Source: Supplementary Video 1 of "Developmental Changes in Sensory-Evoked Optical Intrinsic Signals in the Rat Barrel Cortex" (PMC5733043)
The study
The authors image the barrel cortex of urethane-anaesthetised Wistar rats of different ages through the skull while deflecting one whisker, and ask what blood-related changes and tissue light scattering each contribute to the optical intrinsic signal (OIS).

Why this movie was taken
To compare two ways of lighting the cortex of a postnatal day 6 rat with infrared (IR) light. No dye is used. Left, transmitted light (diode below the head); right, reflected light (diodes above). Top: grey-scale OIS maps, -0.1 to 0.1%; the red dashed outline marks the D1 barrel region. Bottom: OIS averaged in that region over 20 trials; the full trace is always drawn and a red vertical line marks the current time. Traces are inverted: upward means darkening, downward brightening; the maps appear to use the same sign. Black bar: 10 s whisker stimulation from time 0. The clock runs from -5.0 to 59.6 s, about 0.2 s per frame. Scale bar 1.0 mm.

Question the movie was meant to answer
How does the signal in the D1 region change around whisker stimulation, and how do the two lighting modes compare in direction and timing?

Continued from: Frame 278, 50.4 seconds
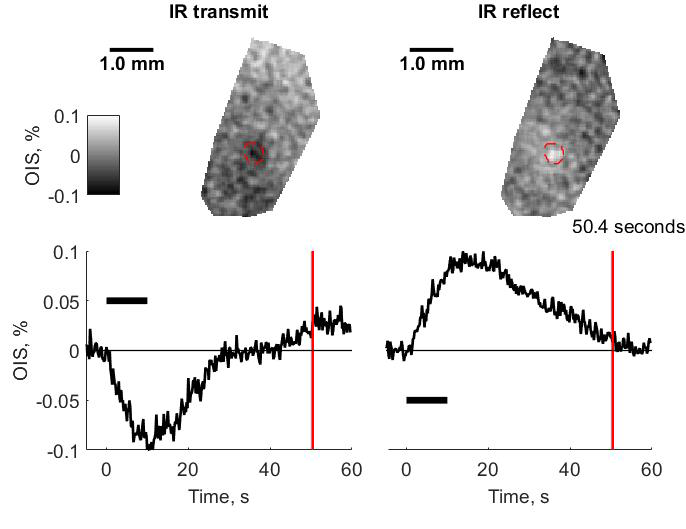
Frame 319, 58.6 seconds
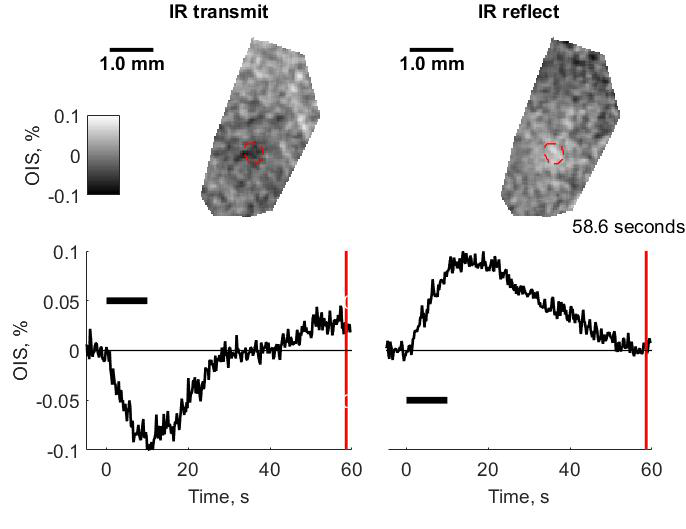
The D1 column is back at rest in reflected light but not in transmitted light, more than 45 s after the whisker stopped. Reflection reaches zero by about 52-56 s and then stays within noise, and its map contrast now matches the light D1 patch seen before stimulation. Transmission holds near 0.03% darkening, perhaps easing to about 0.02% at the end. About half of that is shared by the tissue around D1, so only a small part, near 0.01%, is specific to the column. Residual blood, slow drift or different sampling depths could each leave so small a difference, and nothing in reflection shows that cells have shrunk past rest. The vessel-like branches have regained some of their resting lightness in transmission, but remain about 0.035% darker than before stimulation.

Across the movie, the modes respond in opposite directions, as expected if swelling lowers scattering. Transmission peaks near 10-11 s and recovers by about 28 s; reflection peaks near 14-20 s and recovers over 20 s later. One scattering process sampled identically cannot explain that. The branches, which darken after the column responds and recover more slowly, make a slower absorption change the likeliest addition, though this movie alone cannot prove that it acts within D1.

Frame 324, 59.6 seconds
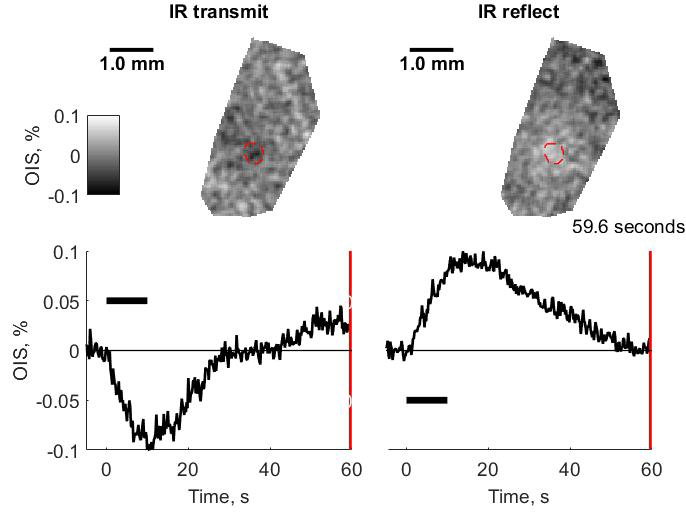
The D1 column shows no real change in this last second, so the movie ends with the tissue close to rest but not fully reset in transmission almost 50 s after the whisker stopped. Transmission stays near 0.02-0.03% darkening and reflection within noise of zero. D1 remains faintly lighter than its neighbours in reflection, just as it was before stimulation, which confirms that the reflected signal has returned to its starting state.

The dark barrel-sized spot in transmission was also there at rest and is now only slightly deeper. It persists as the broad gradient weakens by 59.6 s, so the gradient does not create it. The small remaining transmission change is shared with nearby tissue, and the vessel-like branches are still recovering, so leftover blood or slow drift is more likely than shrunken cells. Such a long tail is not unusual here: the median response in P6 rats has been reported to last about 60 s (PMC8099888). The transmission trace has not returned to baseline, so the movie cannot show how long this late phase lasts.

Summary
Moving the D1 whisker should drive thalamic input to its barrel, making neurons and glia take up ions and water. Swelling lowers scattering, so more infrared light crosses the tissue and less returns; added haemoglobin absorption would darken both views. The maps show uninverted brightness, apparently relative to each site's average over the recording, so D1 at rest already looks light in reflection and slightly dark in transmission. By 1.6 s transmission had brightened, with reflection only starting to darken. By 8.6 s a patch about 0.5 mm wide in transmission and 0.65 mm in reflection had opposite signs, joined by a smaller spot about 1 mm away. Transmission peaked near -0.1% at 10-11 s and returned to zero by about 28 s, while reflection stayed near 0.09% at about 14-20 s and reached zero only at 52-56 s. Vessel-like branches beside D1 darkened in transmission from about 2-3 s, were darkest at 19-23 s and recovered only partly. Opposite directions fit a fall in scattering as the main early process; the mismatched recovery and the vessels suggest a slower absorption rise as well.

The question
During stimulation D1 brightens in transmission and darkens in reflection, with similar size (about 0.1% and 0.09%), and both changes outlast the whisker movement. Transmission leads by about half a second to a second, peaks earlier and recovers over 20 s sooner. The movie answers direction clearly: the paired patches at 8.6 s and both traces show it. It answers timing well for this one animal, from the traces; the onset lead is less secure because transmission is noisier. It answers the cause only partly. Opposite signs argue against absorption alone, and the vessel branches point to added blood, but no frame separates blood, depth and drift within D1. Each map also averages near zero over the field, and the traces follow the maps, so a uniform change across the cortex would be invisible in both.

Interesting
First, the branches reverse from light to dark in transmission after the whisker starts, reaching about 0.085% at 19-23 s. Onset locked to stimulation suggests a slow blood response; that they are vessels is fairly likely, but their absence in reflection is unexplained. From 28 to 40 s, when transmission is near zero but reflection still 0.05-0.035%, this extra absorption may be cancelling residual swelling. Haemoglobin-sensitive wavelengths and depth-resolved imaging would test it.

Second, the spot 1 mm from D1 changes in both modes by 0.04-0.05%, well above comparable places elsewhere, and loses its transmission signal first, as D1 does. It may be secondary somatosensory cortex, which a single whisker already drives in newborn mice (PMC9172289), or another whisker's column. I am confident of the event, not of its identity; electrode recording or later anatomy would identify it.

Third, D1's late contrast, darker in transmission and lighter in reflection, looks like a reversal but largely matches its resting contrast. Reflection ends where it began; transmission ends only 0.02-0.03% darker, about half of it shared with nearby tissue. So there is no good evidence that cells shrink past rest. Longer recordings and no-stimulus trials would show whether the remainder is blood or drift.

